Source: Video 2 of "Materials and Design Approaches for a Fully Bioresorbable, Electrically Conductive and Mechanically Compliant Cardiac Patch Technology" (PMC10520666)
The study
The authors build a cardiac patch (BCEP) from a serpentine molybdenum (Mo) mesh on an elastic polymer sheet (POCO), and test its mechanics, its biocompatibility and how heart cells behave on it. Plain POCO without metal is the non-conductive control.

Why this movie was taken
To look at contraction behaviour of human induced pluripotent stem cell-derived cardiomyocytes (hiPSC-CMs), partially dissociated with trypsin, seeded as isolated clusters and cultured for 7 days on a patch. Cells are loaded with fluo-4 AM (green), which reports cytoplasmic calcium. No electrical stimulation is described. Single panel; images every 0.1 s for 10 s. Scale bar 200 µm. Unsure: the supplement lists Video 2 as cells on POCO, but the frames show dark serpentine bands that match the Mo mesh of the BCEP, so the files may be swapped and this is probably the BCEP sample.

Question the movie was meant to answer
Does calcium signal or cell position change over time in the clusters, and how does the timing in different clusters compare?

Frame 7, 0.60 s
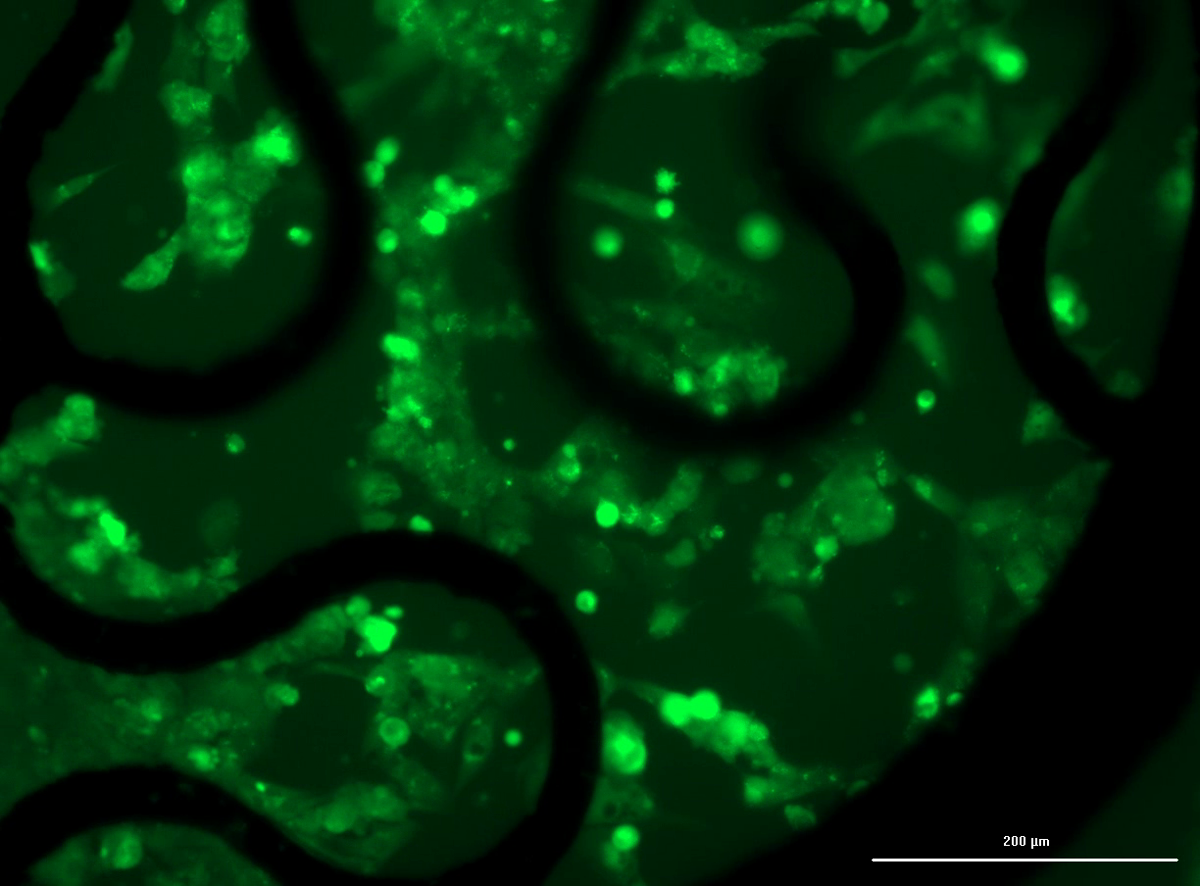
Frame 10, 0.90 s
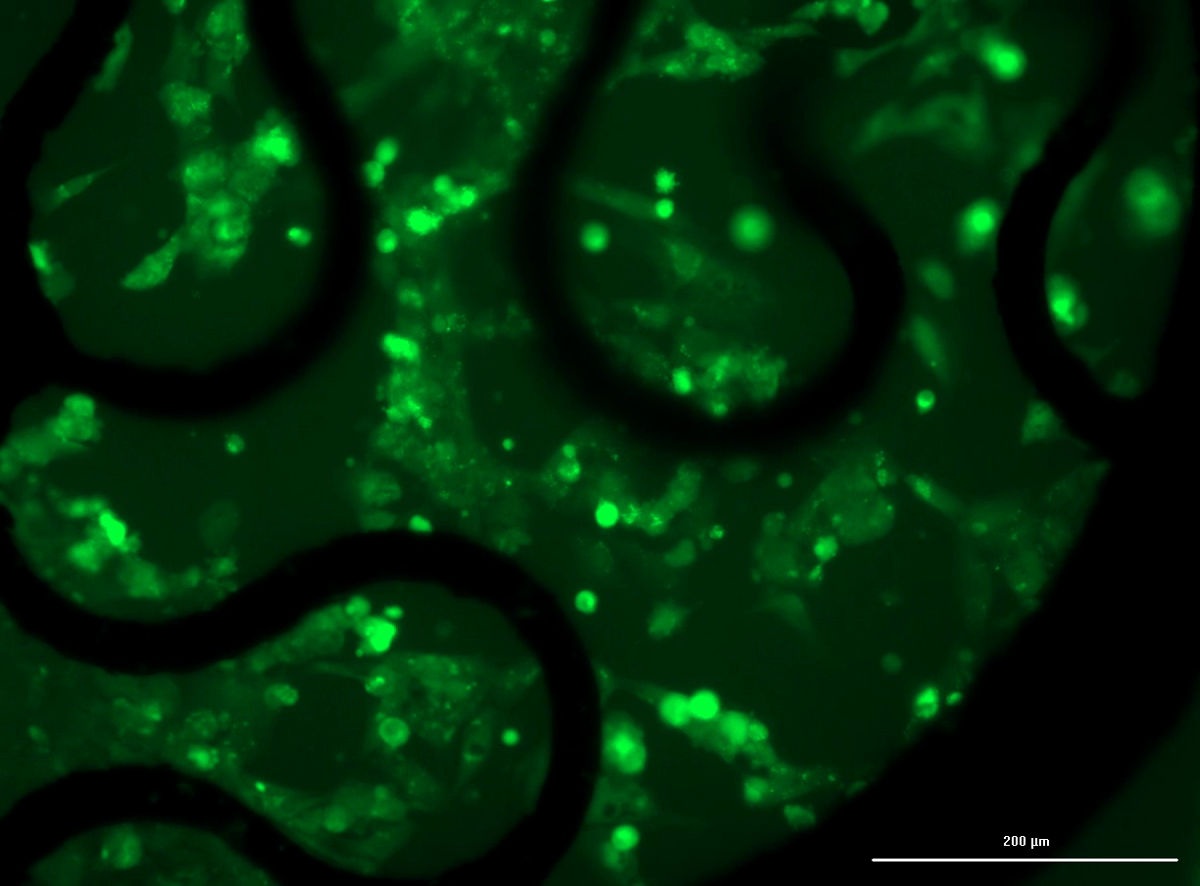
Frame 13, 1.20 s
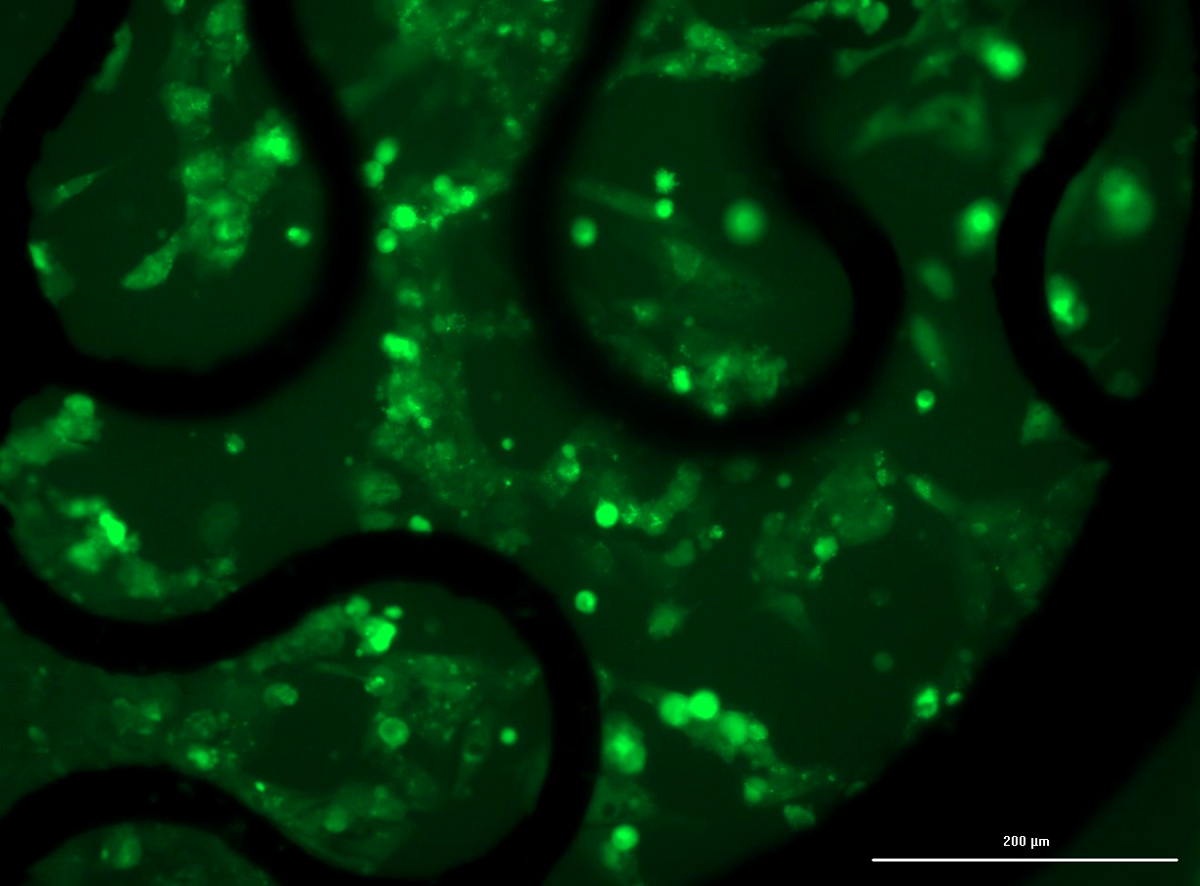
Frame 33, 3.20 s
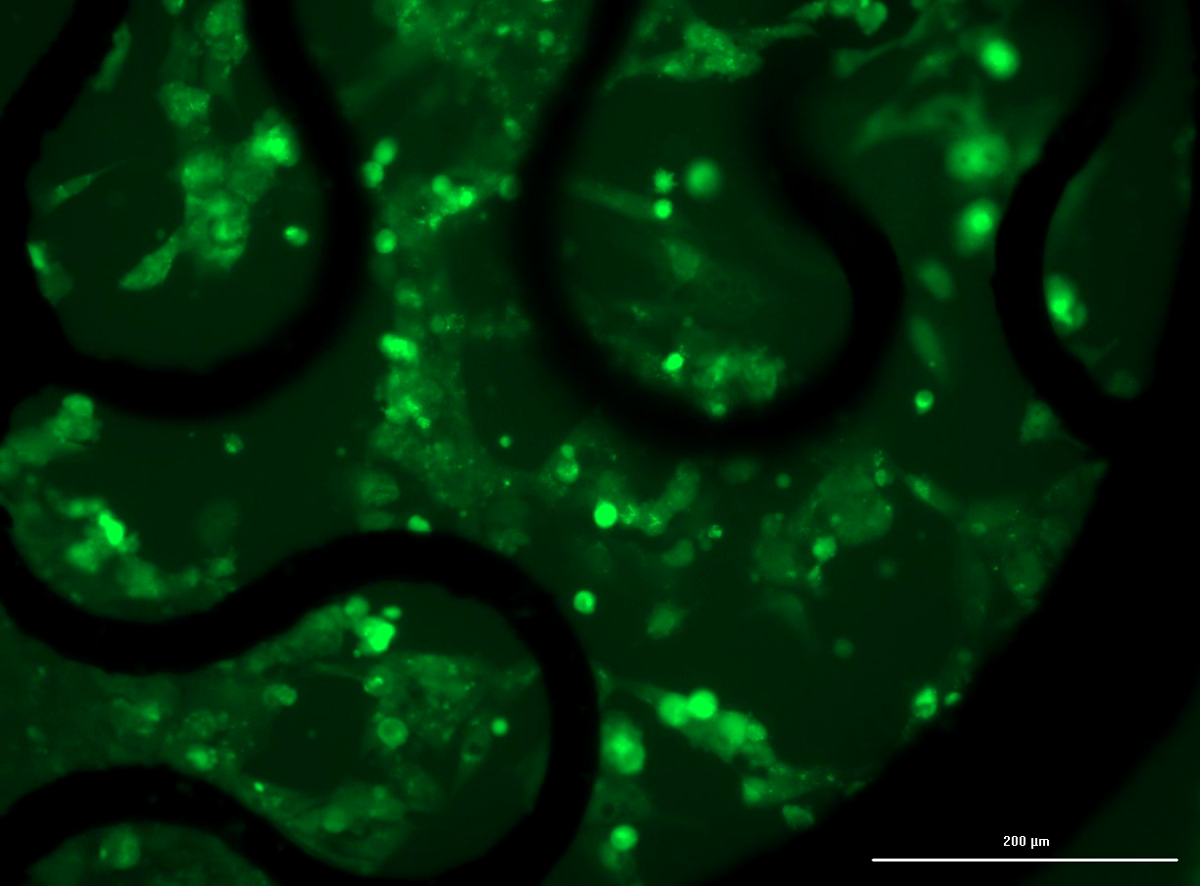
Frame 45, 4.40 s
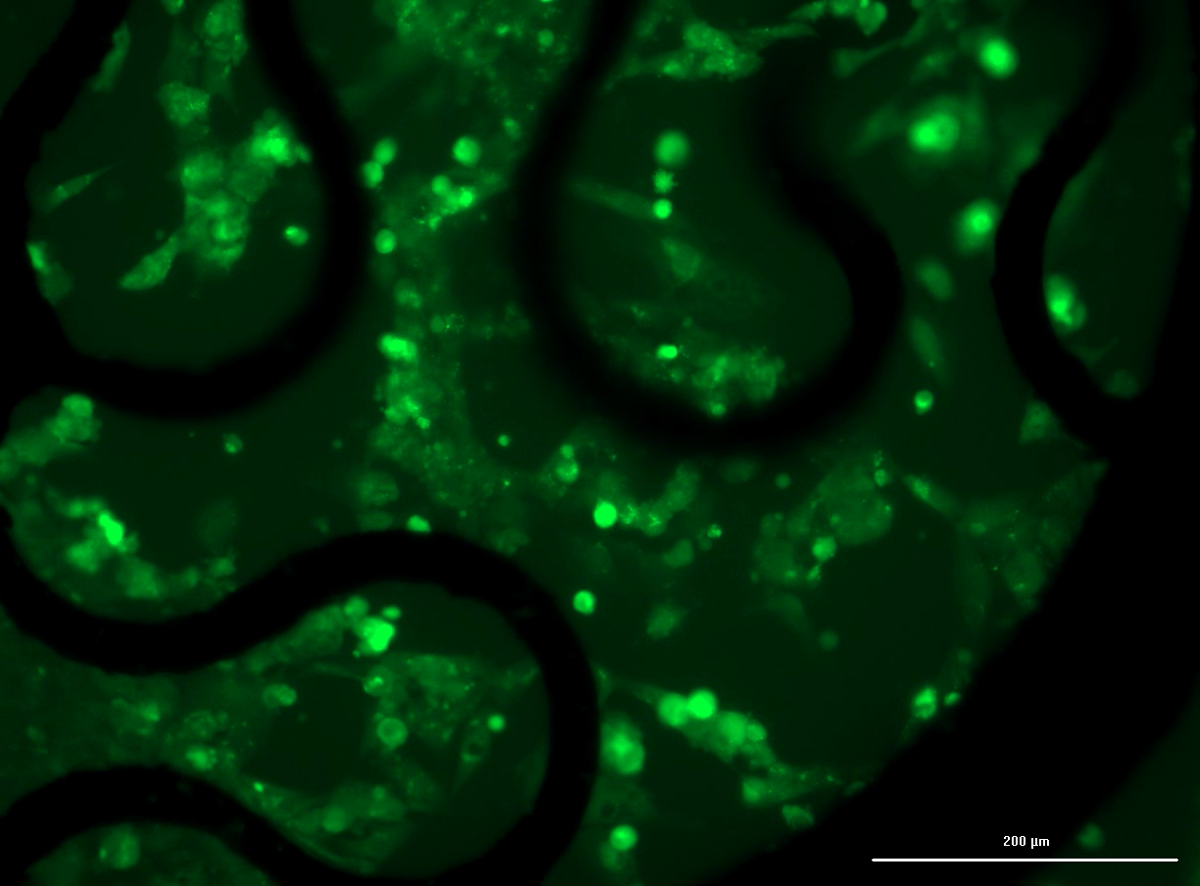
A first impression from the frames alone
A sheet across an opaque band follows the lead cluster sooner than a strip in the same window. Seen: where sampling catches the upstroke, the rounded cluster leads, the lower-left sheet follows closely, and the central strip rises late with the upper-left aggregate. By eye from the scale bar, the lower-left sheet and central strip lie at similar straight-line distances from the rounded cluster, roughly 270-300 µm. Only the lower-left sheet is separated from it by a band. A band crossing therefore does not appear to be the main source of delay. Inference: cells beneath or over the band may make a good connection while sparse thin cells slow the route to the central strip; or the impulse may enter from outside the view; or the metal may contribute. This spatial mismatch is more informative than synchrony alone. Slower calcium release in the strip could mimic part of the lag.

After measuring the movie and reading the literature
Heart-cell signal lags unevenly across metal bands
In one field, in all seven beats whose rise was caught cleanly, heart cells beyond a metal band fired before cells in the same open window as the early cluster, but other places along the bands, including the top of the same loop, do show extra lag, so the bands cannot be called free of delay.

First, what is missing or adverse. There is one mesh field, no voltage, no pacing and no view of cells over the metal. A test against gaps of equal width went against the broad claim that bands add no delay.

What is seen. Clusters of heart cells beat together nine times in ten seconds. Because the rhythm drifts against the camera, successive beats sample different phases of the rise. In seven of seven informative beats the right part of the lower-left sheet is ahead of the central strip; over all nine beats with another baseline it is ahead in eight, with one tie. Region order repeats between beats (rank correlation 0.82-0.99). The strip is still flat when the cluster starts, so slow rise alone fails. The fit gives -0.4 +/- 1.7 ms for the sheet's right part and 16.9 +/- 2.4 ms for the strip, with absolute values depending on an unreported exposure. The order survives removal of every row-dependent component.

What must be corrected. The rounded cluster is not a unique leader, since several lower-right regions start within about 2 ms. Distance from it explains 11% of onset variance, a plane 74%, and the plane accounts for about half the mismatch. Equal distance from the cluster is thus a poor yardstick.

What the bands do. On the cluster's side the sheet's band shows little net step (-1.1 ms). At the top of the same loop, sheet and lower strip lie 120 um apart yet differ by 11-17 ms. Across the field, 10 of 26 crossing sites exceed 6 ms, against 1 of 27 across silent gaps without a band and 0 of 22 in continuous tissue. These sites are not independent, and the pooled effect, +0.7 ms, is within a shifted-band null (p = 0.15). The reader's inference therefore holds for the one crossing named, not for bands in general.

Untested is the carrier. Cells hidden by the metal, a route outside the view, or local coupling by metal all remain. Fibroblast inserts can relay 300 um. Graded lags beside the same mesh fit poorly with the authors' conclusion that it electrically unites the clusters. Mesh-free patches also lag in 3 of 12 regions.

The paper plots six traces from this field as synchronous and frequency only in Figure S9. Nearest published networks cover 300 um in 2-6 ms. What is left is a single-field case of slow, uneven spread, and a caution about judging synchrony at 0.1 s.

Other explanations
1. Entry from outside the view, with route length setting most of the timing: about 50%, compatible with the above. For: lower-right regions start together, plane fit. Against: 26% of variance is unexplained, and steps sit at some bands.
2. Metal couples the clusters (authors' view): about 10%. For: little net step at the sheet's right flank. Against: 11-17 ms steps at the top of the same loop, and the band-enclosed upper-left aggregate is the latest region in the fit except for one neighbour within error. Weak or local coupling by metal is not excluded.
3. Slower calcium release alone: about 7%. Against: changing ratio and fast fitted strip rise, 49 against 86 ms. A longer voltage-to-calcium latency remains possible.
4. Shutter, glare or compression alone: about 5%. For: 62% of variance follows rows. Against: order survives full row removal, silent cell-free patches.
5. Separate pacemakers with fixed phase lags: about 10%. For: clusters described as isolated. Against: same order beat to beat and a right-to-left gradient in the sheet.

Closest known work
Nearest: PMC7765075 (opened): human ES-derived cardiomyocyte networks take 2.1-5.8 ms over 300 um; here about 17 ms (7-26 ms by exposure) over about 300 um. Same kind of spread; no bands or metal, electrodes not calcium.
PMC10520666 (opened): the same movie, reported as synchronous, without lags.
PMC10920281 (opened): calcium-dye maps of rat monolayers slowed by myofibroblasts through pores; cites insert-length-dependent delay.
PMC10538996 (opened): review; fibroblast inserts relay activation up to 300 um.
PMC6795503 (opened): review crediting conductive scaffolds with synchrony.
PMC8178324 (opened): joined clusters share a rhythm.
PMC9830584, PMC10487143 (opened): mapping methods.
Left as new: onset lags within one field on a metal-mesh patch, with site-dependent steps at bands. My searches met no such map; they cover titles and abstracts of open papers only.

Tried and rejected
My own first claim that bands add no delay was narrowed: it rested on pooled pairs, and site-level and gap-matched tests went against it. Signed medians for adjacent windows in a check also disagreed: -0.5 and -0.9 ms for two of five window pairs, but -8.1, 10.1 and -3.7 ms for the others. First window segmentation failed because borders joined windows. Point source at the cluster: rejected (11% of variance). Pure slow rise: rejected. In the mesh-free movie region "left" skips or nearly skips beats and was left out of the timing fit; two late regions there are noisy (27 +/- 12, 12 +/- 5 ms). A short-long interval (about 1.01 then 1.28 s from a check onsets) was not pursued.

